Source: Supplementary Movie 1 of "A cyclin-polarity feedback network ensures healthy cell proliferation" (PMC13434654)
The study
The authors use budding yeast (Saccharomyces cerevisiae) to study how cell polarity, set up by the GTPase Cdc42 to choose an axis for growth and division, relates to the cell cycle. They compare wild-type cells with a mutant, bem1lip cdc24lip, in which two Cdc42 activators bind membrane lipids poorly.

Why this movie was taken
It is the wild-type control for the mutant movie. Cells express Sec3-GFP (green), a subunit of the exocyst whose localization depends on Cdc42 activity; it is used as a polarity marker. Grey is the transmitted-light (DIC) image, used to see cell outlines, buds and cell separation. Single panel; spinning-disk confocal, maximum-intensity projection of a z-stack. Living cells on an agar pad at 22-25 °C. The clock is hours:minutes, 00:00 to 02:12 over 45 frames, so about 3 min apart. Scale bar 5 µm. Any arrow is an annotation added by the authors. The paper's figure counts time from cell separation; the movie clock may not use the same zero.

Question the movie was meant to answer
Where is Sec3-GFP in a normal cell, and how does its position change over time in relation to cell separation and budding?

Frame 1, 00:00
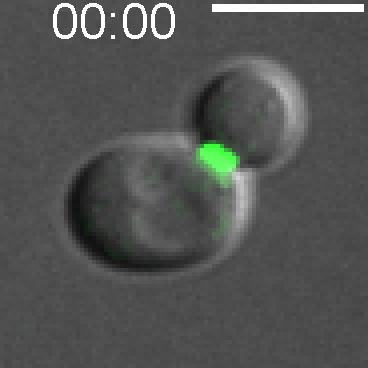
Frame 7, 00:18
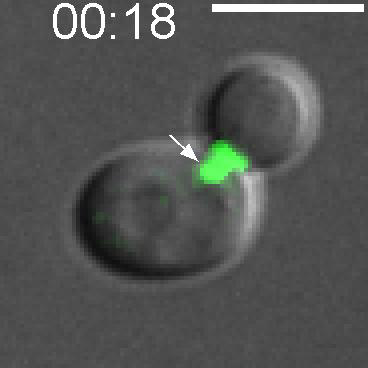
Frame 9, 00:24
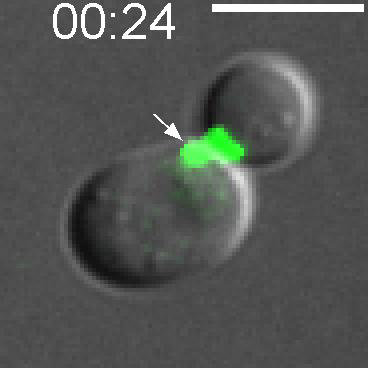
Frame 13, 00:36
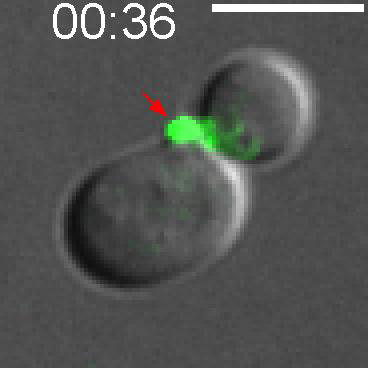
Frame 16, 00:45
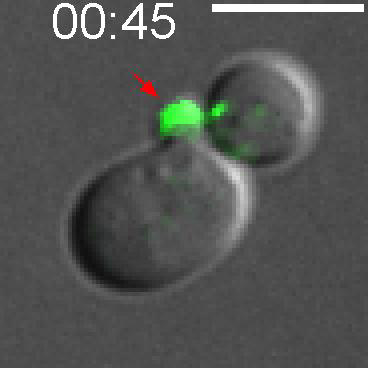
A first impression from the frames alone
The mother focuses her next polarity site while the division-site exocyst band is still present and before the cells visibly hinge apart. Seen: weak Sec3-GFP beside the neck at 00:09 condenses into a patch by 00:15-00:18. The mother swings at 00:24, and signal stands outside her outline from about 00:30. The neck band stays bright throughout, so two exocyst targets coexist for about 15 min. Known: division-site and bud-site polarity are usually described as successive, with negative control inside the old division site. Inference: the G1 polarity programme in a mother may begin before septum degradation ends, so focusing does not need completed separation. Membrane closure could already be complete, so this need not precede cytokinesis itself.

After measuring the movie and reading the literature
Yeast mother marks next bud before swinging apart
In three of three wild-type divisions examined (two cells), the secretion marker Sec3 began to spread beside the division site while the old signal there was still bright and before mother and daughter swung clearly apart, but whether their membranes or wall had already separated was not tested.

The decisive test is missing: no movie shows Sec3 with a membrane, septum or wall marker, so the claim that polarity begins before septum breakdown ends is untested. What can be judged is order relative to visible movement.

In the first division, green beside the neck band is flat at 5-6 units for 0-6 min and then 42, 52 and 105 at 9, 12 and 15 min; control windows stay near or below 9. Relative rotation is about 1 degree at 9-12 min, 3.6 at 15 and 9.4 at 24. The shoulder therefore leads the obvious swing by about 15 min, but the first movement by only 0-6 min. The bright patch appears as small rotation starts. Band and patch coexist for 15-20 min, and the last of the band lies over the daughter.

The order recurs in 3 of 3 wild-type divisions, from two cells. In the same mother's second division the footprint widens at 02:06, distance rises at 02:09 and rotation jumps at 02:12, although a fixed-window measure failed there. In Movie 8 lateral spread at 140 min precedes the axis swing at 145-150, but centre distance, poorly registered, rises already at 140. One mutant neighbour, only viewed, kept a bright band without a lasting mother patch, though with weak mother-side spots. It weakly opposes a tilted-ring reading.

The likely biology is familiar: the mother polarizes beside her last division site in early G1 while cytokinetic exocyst lingers. In one Movie 5 cell the Myo1 ring was gone 9-18 min before distance or axis changed, leaving room for closure first; this is inference from another cell and marker. The nearest opened paper, PMC10617600, shows new septins beside the old septin ring in wild type and Cdc42-GTP in early G1 mothers; PMC3582507 shows active Cdc42 beside the division site after ring contraction.

The source paper plots this cell with separation at 0 and polarization at 12-15 min, and all wild-type Sec3 values as positive. That opposes the first reader's wording, unless separation is taken as the later swing. The paper says it scores displacement or rotation with Sec3; I find no clear rotation until 15 min, but movement before the clip cannot be excluded. Its Whi5 plot includes exits before separation. I did not open Fig. 2 or Supplementary Fig. 3. What remains new is small: Sec3 timing against the swing in three divisions.

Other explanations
1) Separation has already begun, or wall cleavage is complete, when the patch starts (about 0.45; can be true together with the best explanation). For: authors set time 0 at the clip start for this cell; about 1 degree of rotation at 9 min; early distance rise in Movie 8. Against: no clear rotation until 15 min, swing at 24; lack of rotation cannot show an intact septum. 2) Tilted or split neck ring, not a new site (about 0.12). For: maximum projection, small tilt beginning close to the shoulder, 3-5 min frames. Against: one-sided, and continuous with the bud in 2 of 2 divisions followed; a mutant neighbour shows a bright band without a lasting mother patch, although weak spots lie on its mother side as the band fades (one cell, viewed only). 3) Drift, saturation or display artefact as the whole cause (under 0.03): the window rises 8-fold against its own baseline and control windows do not. 4) Polarization before cytokinesis itself (about 0.05): untested; in division 2 the band had been present 12 min.

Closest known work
Nearest: PMC10617600 (opened). In WT, new septins appeared next to the old septin ring (95%, n=60), with Cdc42-GTP in early G1 mothers; septin recruitment within 16 min of cytokinesis in 90% of mothers (n=22, 37 C). Same: new site built beside a persisting old one soon after cytokinesis. Differs: not Sec3, not timed against swing. PMC3582507 (opened): active-Cdc42 reporter concentrates next to the division site after ring contraction in WT; new septin ring forms as the old mother-side one goes; its abstract says the new site follows separation. PMC7328677 (opened, review): Cdc42 polarizes soon after cytokinesis through Bud3; first G1 step about 3 min in mothers. PMC7409549 (opened): Bem1 arrives at the neck about as Myo1 leaves. PMC4951512 (opened, review): exocyst moves to the neck at mitotic exit. Left as new: only Sec3 timing against the physical swing, in 3 divisions.

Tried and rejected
Main movie has no repeated frames by frame difference. Movie 8 panel A freezes at 3:00, so frames after 37 were not used. Patch versus band brightness abandoned: saturation, and green added on DIC grey. First registration lost the mother after 21 min, r about 0.8; replaced. Fixed window for division 2 failed: it read 31.9 and 54.2 when the band arrived at 01:54-01:57 and 22.8 at 02:06, so it gives no shoulder onset; I used footprint and pictures instead. Movie 8 rotation fluctuates from +8 to -5 degrees with r down to 0.73 before 150 min, so only axis angle and images are used. Movie 5 rotation is also noisy, about 5 degrees. Searches covered open PubMed Central papers only and found no Sec3-versus-swing timing.

